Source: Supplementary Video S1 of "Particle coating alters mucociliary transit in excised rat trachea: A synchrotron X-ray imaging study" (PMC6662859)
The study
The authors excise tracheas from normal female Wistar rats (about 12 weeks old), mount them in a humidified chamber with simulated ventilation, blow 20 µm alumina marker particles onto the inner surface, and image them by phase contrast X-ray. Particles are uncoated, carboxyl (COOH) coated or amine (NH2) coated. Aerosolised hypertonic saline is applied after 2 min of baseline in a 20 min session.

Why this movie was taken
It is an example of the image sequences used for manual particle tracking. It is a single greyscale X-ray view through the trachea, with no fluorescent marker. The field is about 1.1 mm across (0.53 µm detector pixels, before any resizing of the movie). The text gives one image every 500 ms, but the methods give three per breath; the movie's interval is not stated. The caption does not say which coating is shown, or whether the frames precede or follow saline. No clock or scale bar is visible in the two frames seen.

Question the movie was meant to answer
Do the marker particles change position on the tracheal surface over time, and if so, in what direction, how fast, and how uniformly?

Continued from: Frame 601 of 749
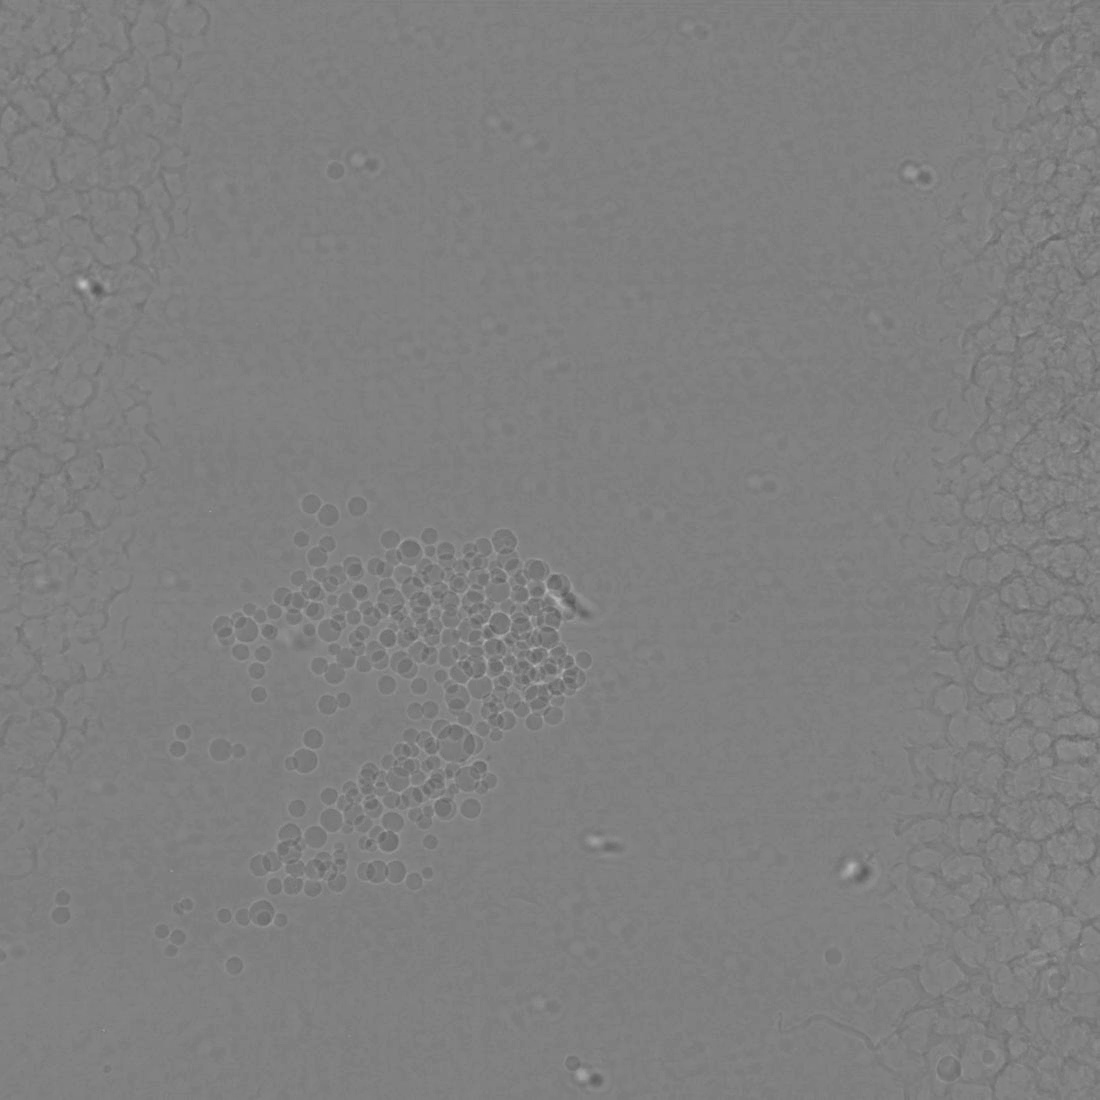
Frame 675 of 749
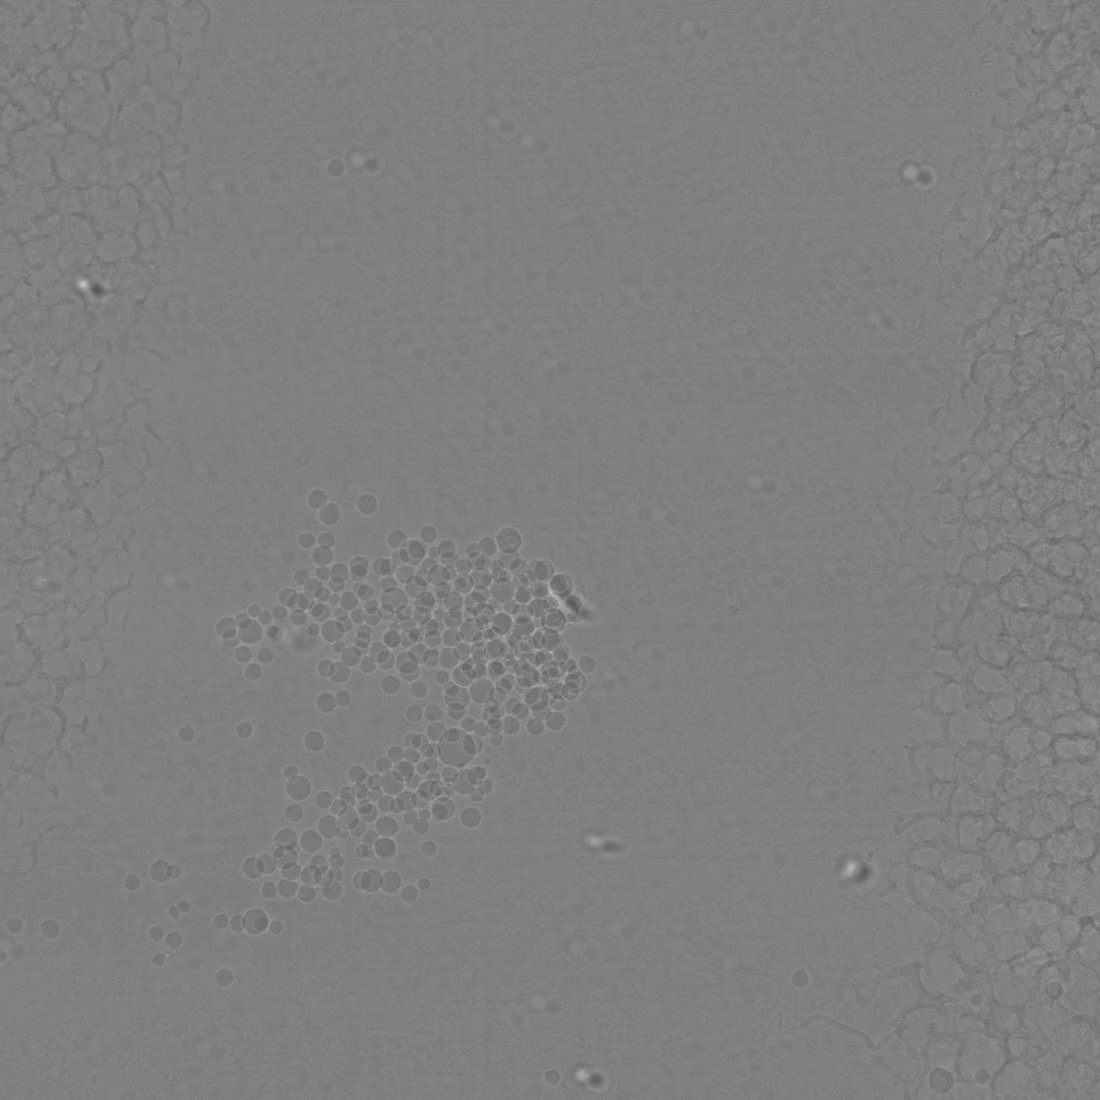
The crosswise stream behind the raft is now the strongest transport on this airway surface, and particles seem to enter it one at a time. The large particle and its small neighbour travelled about 130 µm, with one step of about 52 µm, so last time's "late pulse" was the start of sustained drift. One of two touching singles then broke away, covering about 75 µm in a single exposure step and overtaking them, while its partner hardly moved. A third, nearer the raft, jumped about 30 µm in the last step. If exposures are 500 ms apart, the large particle averaged about 55 µm/s, within reach of ciliary transport on the mouse tracheal wall (PMC8959816). Staggered starts argue against a shared airflow pulse; release from sticky mucus into a moving layer fits better, though cilia firing patchily could also do it.

The raft's upper side mainly rocked with the breath, with almost no net advance, while much of the lower arm slid 6–13 µm sideways, so the load keeps opening out. The earlier drifter pair separated again, which weakens my capillary suggestion. Flank cells moved only with the breath; ciliary drive remains unproven.

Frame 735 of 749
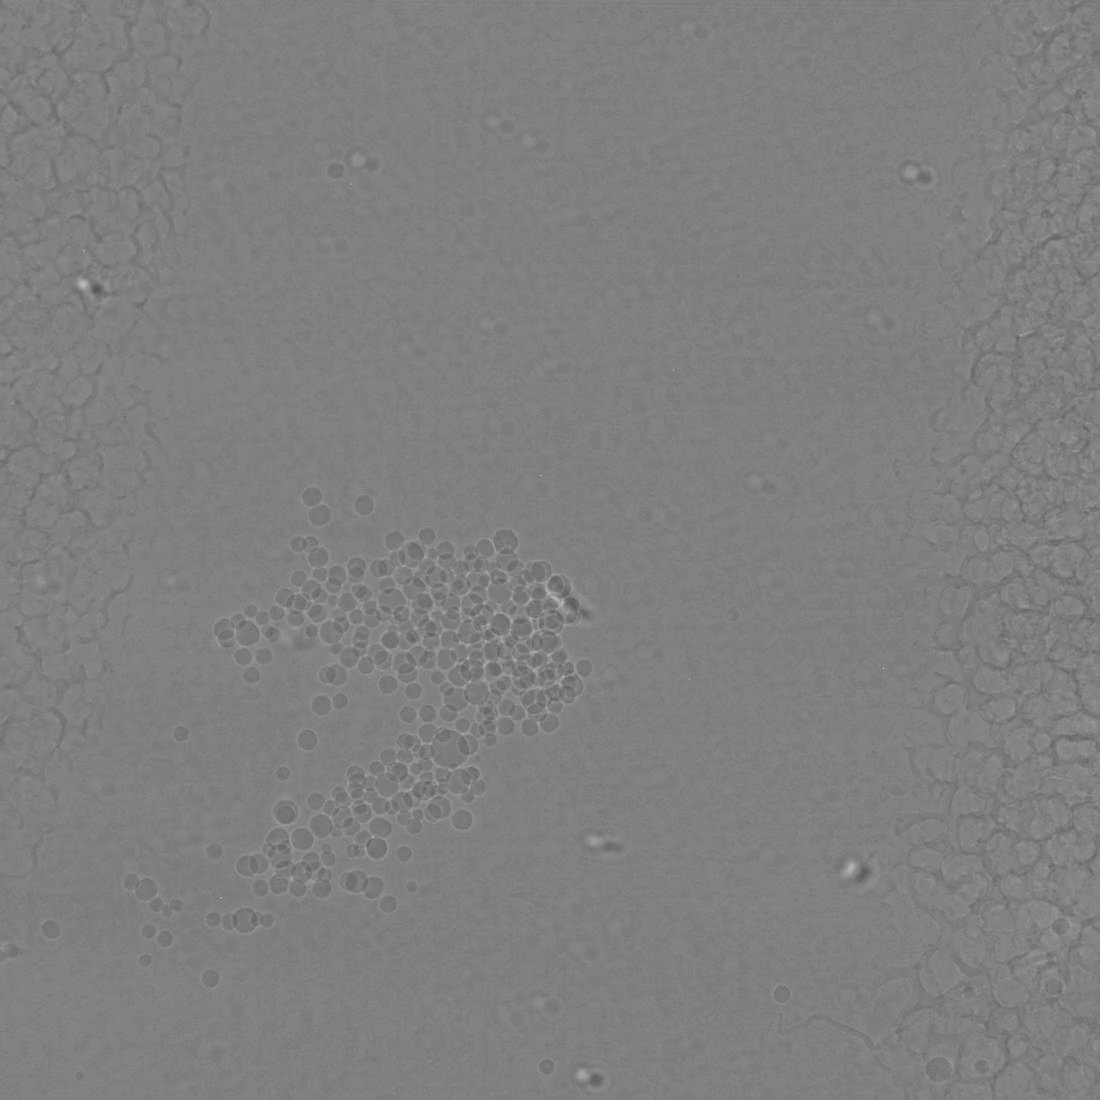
The airway surface still moves particles crosswise behind the raft, but mainly one at a time, while the earlier drifters slow down. The single that jumped last time kept going for about 120 µm, in exposure steps of about 38, 36, 19 and 35 µm, so it drifted persistently with one slower spell. Those steps ignore the breathing rhythm that still rocks the raft. A neighbour within 60 µm barely moved. The large particle of the earlier drifting group covered only about 20 µm. This uneven handover favours particles catching and releasing on sticky mucus, or patchy ciliary drive, over steady drainage or a breath-paced airflow push.

The raft is effectively parked. Its largest body shifted back about 5 µm and forward about 3 µm with each breath, and its upper side a little less, with no forward gain. The lower arm keeps loosening: one large particle slid about 25 µm onto a smaller one, and singles along its outer edge moved 20–25 µm backward. A distant single drifted likewise. Flank cells moved only with the breath, and ciliary drive remains unproven.

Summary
Known airway biology: cilia beat in a watery layer and push mucus, which carries trapped debris toward the larynx. Cilia and mucus are unresolved here, so the alumina particles report only the resulting transport.

The movie holds 50 distinct exposures, each shown for about 15 frames, so it lasts about 25 s if exposures are 500 ms apart. The flanking cells swing by about 2 µm every third exposure, matching three exposures per simulated breath. Sparse particles were already moving unevenly when a crowd slid in from the field's edge around frames 45–61 (1.5–2 s), too fast for normal clearance. It advanced as a raft by about 70 µm per exposure until frame 91 (3 s), then in breath-paced steps carrying it about 73, 35, 20 and 11 µm over successive breaths to frame 271 (9 s), compacting and shearing. At frame 301 (10 s) the wall moved two to four times more than usual and the raft went back by nearly 70 µm. It regained about 19 and 8 µm over the next two breaths, then only rocked with breathing while its lower arm loosened. From about frame 421 (14 s), particles behind it drifted crosswise, often starting one at a time and without following the breath. Ventilation, through airflow or wall movement, probably paces the raft; adhesion and ciliary drive may shape the rest.

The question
Yes, the particles move, but neither uniformly nor in one lasting direction. The raft advanced roughly 130–140 µm over frames 61–91 in two exposure steps, about 130–140 µm/s if exposures are 500 ms apart. Its gain roughly halved with each breath, it reversed by nearly 70 µm in one step, and it ended with no net advance. Others moved backward or crosswise, reaching about 75 µm in one step (frames 601–675), while one isolated particle stayed within a few micrometres throughout. Comparisons between single exposures mix about 5 µm of breathing movement into the raft's drift, so small net movements are reliable only between matching breath phases.

The movie answers clearly whether particles move and how uneven this is, but only partly direction and speed. The larynx end, exact exposure interval, particle depth, coating and saline timing are unknown, so it cannot establish clearance or a treatment effect.

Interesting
First, the raft's stop-start advance kept time with the breath: its largest step nearly always came when the flank cells' shift peaked, and its retreats one exposure later. I am confident of the timing, less so of the mechanism. Pausing ventilation, or changing its rate and depth, would show whether airflow or wall movement drives the steps; what remains would be closer to ciliary transport.

Second, the abrupt reversal coincided with an oversized wall excursion and blurred rims. An exaggerated breath, pressure pulse or knock is likely; an aerosol pulse is possible. Synchronised pressure and aerosol logs would test it.

Third, late drifters behind the raft started separately, ignored the breath and left close neighbours behind, while lower particles swung crosswise with breathing in the opposite sense to the flank cells. Catch and release on sticky mucus is moderately likely, and some particles may lie on the opposite wall. Stereo X-ray views or an opened trachea would assign walls; comparing coatings, or loosening mucus with a reducing agent, would test adhesion; and reversibly cooling the cilia would show which streams need beating.

